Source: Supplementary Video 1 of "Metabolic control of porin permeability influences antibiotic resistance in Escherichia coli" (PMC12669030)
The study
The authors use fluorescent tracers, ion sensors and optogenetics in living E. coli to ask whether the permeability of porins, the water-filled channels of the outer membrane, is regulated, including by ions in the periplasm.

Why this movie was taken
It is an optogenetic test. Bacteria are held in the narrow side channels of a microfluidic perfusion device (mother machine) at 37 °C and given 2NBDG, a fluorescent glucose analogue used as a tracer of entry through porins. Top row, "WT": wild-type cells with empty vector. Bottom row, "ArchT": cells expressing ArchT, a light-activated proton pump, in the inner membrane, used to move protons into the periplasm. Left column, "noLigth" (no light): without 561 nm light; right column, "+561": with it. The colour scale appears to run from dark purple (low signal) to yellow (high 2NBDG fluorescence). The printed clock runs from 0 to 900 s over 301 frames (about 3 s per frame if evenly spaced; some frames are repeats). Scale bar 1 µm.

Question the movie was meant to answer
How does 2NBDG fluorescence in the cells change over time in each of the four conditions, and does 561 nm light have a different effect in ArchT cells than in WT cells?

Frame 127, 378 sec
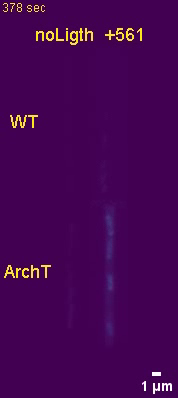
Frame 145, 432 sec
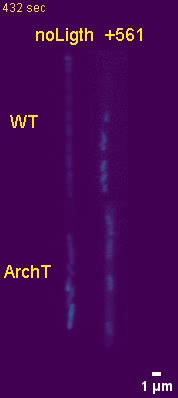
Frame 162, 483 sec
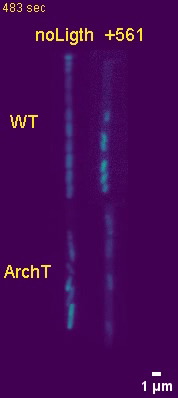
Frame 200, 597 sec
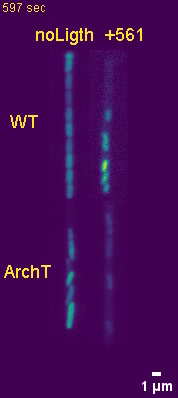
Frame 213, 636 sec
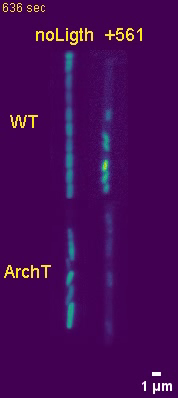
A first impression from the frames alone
The illuminated ArchT plateau may be mostly untrapped or extracellular tracer. Seen: the illuminated ArchT signal is a dim, broad, rather continuous column with weak cell borders. It resembles the diffuse column in the upper illuminated wild-type channel, where no clear cells are resolved. The notes estimate a rise time for the ArchT file (about 45 s) close to that of the faint signal beside the wild-type cells (about 48 s), and faster than the dark wild-type file (about 134 s). Inference: the file may report tracer in the channel, plus tracer equilibrated across the envelope, with almost no trapping. Net accumulation in these cells would then be nearer zero than the plateau suggests. This would not say whether porins or the inner-membrane import step is blocked.

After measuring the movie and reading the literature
Lit pump cells' glow mostly mirrors surrounding dye
In the one filmed channel of bacteria whose light-driven proton pump is switched on, all four measurable cells are two to three times brighter than the dye around them, but that excess hardly grows once the dye has arrived; whether the early excess is trapped, bound or freely exchanging dye is untested.

When ArchT pumps protons outward under light, the bacteria gain far less 2NBDG, and the paper reads this as narrower porins. The first reader asked whether the small remaining signal is just dye outside the cells, or dye not held by them. No washout exists, and the movie cannot say where in the cell the dye sits.

Part of the observation holds. Between the cells of the lit ArchT channel lies a flat column of about 9 units, wider (8.1 px) than the cells (5.9-6.9 px); the upper lit wild-type channel looks alike. Rise times hold too: cells 41-47 s, gaps 37-41 s, wild-type empty channel 46 s, dark wild type 152 s.

But 4 of 4 measured cells stand 2.0-2.8 times above that column, and about 59% of their signal is above it. "Mostly extracellular" therefore fails for the cells.

Using the channel as an internal standard, the cell/channel ratio changes by only -7 to +12% from just after dye arrival to the end in 4 of 4 lit ArchT cells, whatever clip offset or region tracking I chose. In lit wild-type cells it rises by 8-79%; 3 of 4 clearly exceed ArchT and one overlaps. Lag is 0-3 s against 10-81 s. So continuing accumulation is close to zero in these four cells.

Three results go the other way. Cell 3 keeps gaining slightly in every variant, and cell 4 does with tracking. The mean cell excess rises a little more slowly than the channel (50 against 37 s). And an early pool that saturates within about a minute improves the fits and may hold 1-50% of the signal, depending on the cell. Lack of trapping is thus an inference, at about 0.45.

If the fast pool is internal, the outer membrane was not the limiting step; loss of ptsH halves uptake in the paper's own data, so inner-membrane import matters to this readout. Surface binding or dead cells would look the same.

The paper plots the low plateau without defining its background correction in the passages read; its mean creeps up over about 300 s, slower than here. Stills show a similar column in another channel. The closest opened paper states that drug beside cells in side channels cannot be accurately resolved. What is added is a channel-normalised comparison in one channel per strain. It sharpens the paper's result and does not overturn it.

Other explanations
1. Early trapping or binding that saturates within about a minute: allowed by the fits (1-50% of signal by cell). 0.22.
2. Dead, de-energised or light-damaged ArchT cells binding dye passively: same traces; untested. Lit WT cells do accumulate, which is against light alone. 0.18.
3. Slow porin-limited accumulation at a low rate: only 1 of 4 cells (cell 3) grows in every variant, at no more than 1.6% per 100 s. 0.12.
4. Purely extracellular or defocused channel signal: against it, 4 of 4 cells are narrower and 2.0-2.8x brighter than gaps. 0.03. It does fit the gaps.
5. Optics: Methods give a quad-band filter for 561 nm runs, so light-versus-dark brightness is unsafe; this cannot explain the ArchT-WT difference in ratio, since both lit panels should share it.
6. Autofluorescence or 561 bleed-through: ArchT ROIs read 0.0 before dye, within clipping, so not a main source.

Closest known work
Nearest opened: PMC7953842 (passages): same kind of side-channel device, drug accumulation; subtracts PDMS beside each cell, tracks dose in the main channel, and says drug next to each cell in the side channel cannot be accurately resolved. Same confound; different tracer, no ArchT. Left as new: the cell/channel ratio over time in lit ArchT versus lit WT cells, for one channel each.
PMC12669030 (source, opened): same low plateau; signal not split into channel and cell parts.
PMC7116014 (opened, 22, 28): 2-NBDG labelling can fail to report transport in T cells; summarises E. coli uptake through mannose or glucose/mannose transporters.
PMC9173744 (opened, passages, 34): NBD-antibiotics in single cells, saturating curves; no optogenetics.
PMC4376911 (listing only): yeast 2-NBDG uptake needs Hxt transporters.

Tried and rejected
Rise time alone: lit WT cells 1-2, which exceed their channel 4-8x, have tau 57-62 s, close to its 46 s. Flat plateau alone: those two also flatten. My first claim of 'almost no trapping': narrowed to 'almost no continuing accumulation', because a saturating term fits as well or better. Absolute light-dark brightness: filters and clipping. Dark ArchT panel's upper stretch as channel standard: still rising 1.6 to 5.5 with zero surroundings, ambiguous. Cell 3's rise as pure drift: rejected, since peak-tracking ROIs reduce it but leave it above zero. Absolute internal concentration: cell fill of the channel unknown.

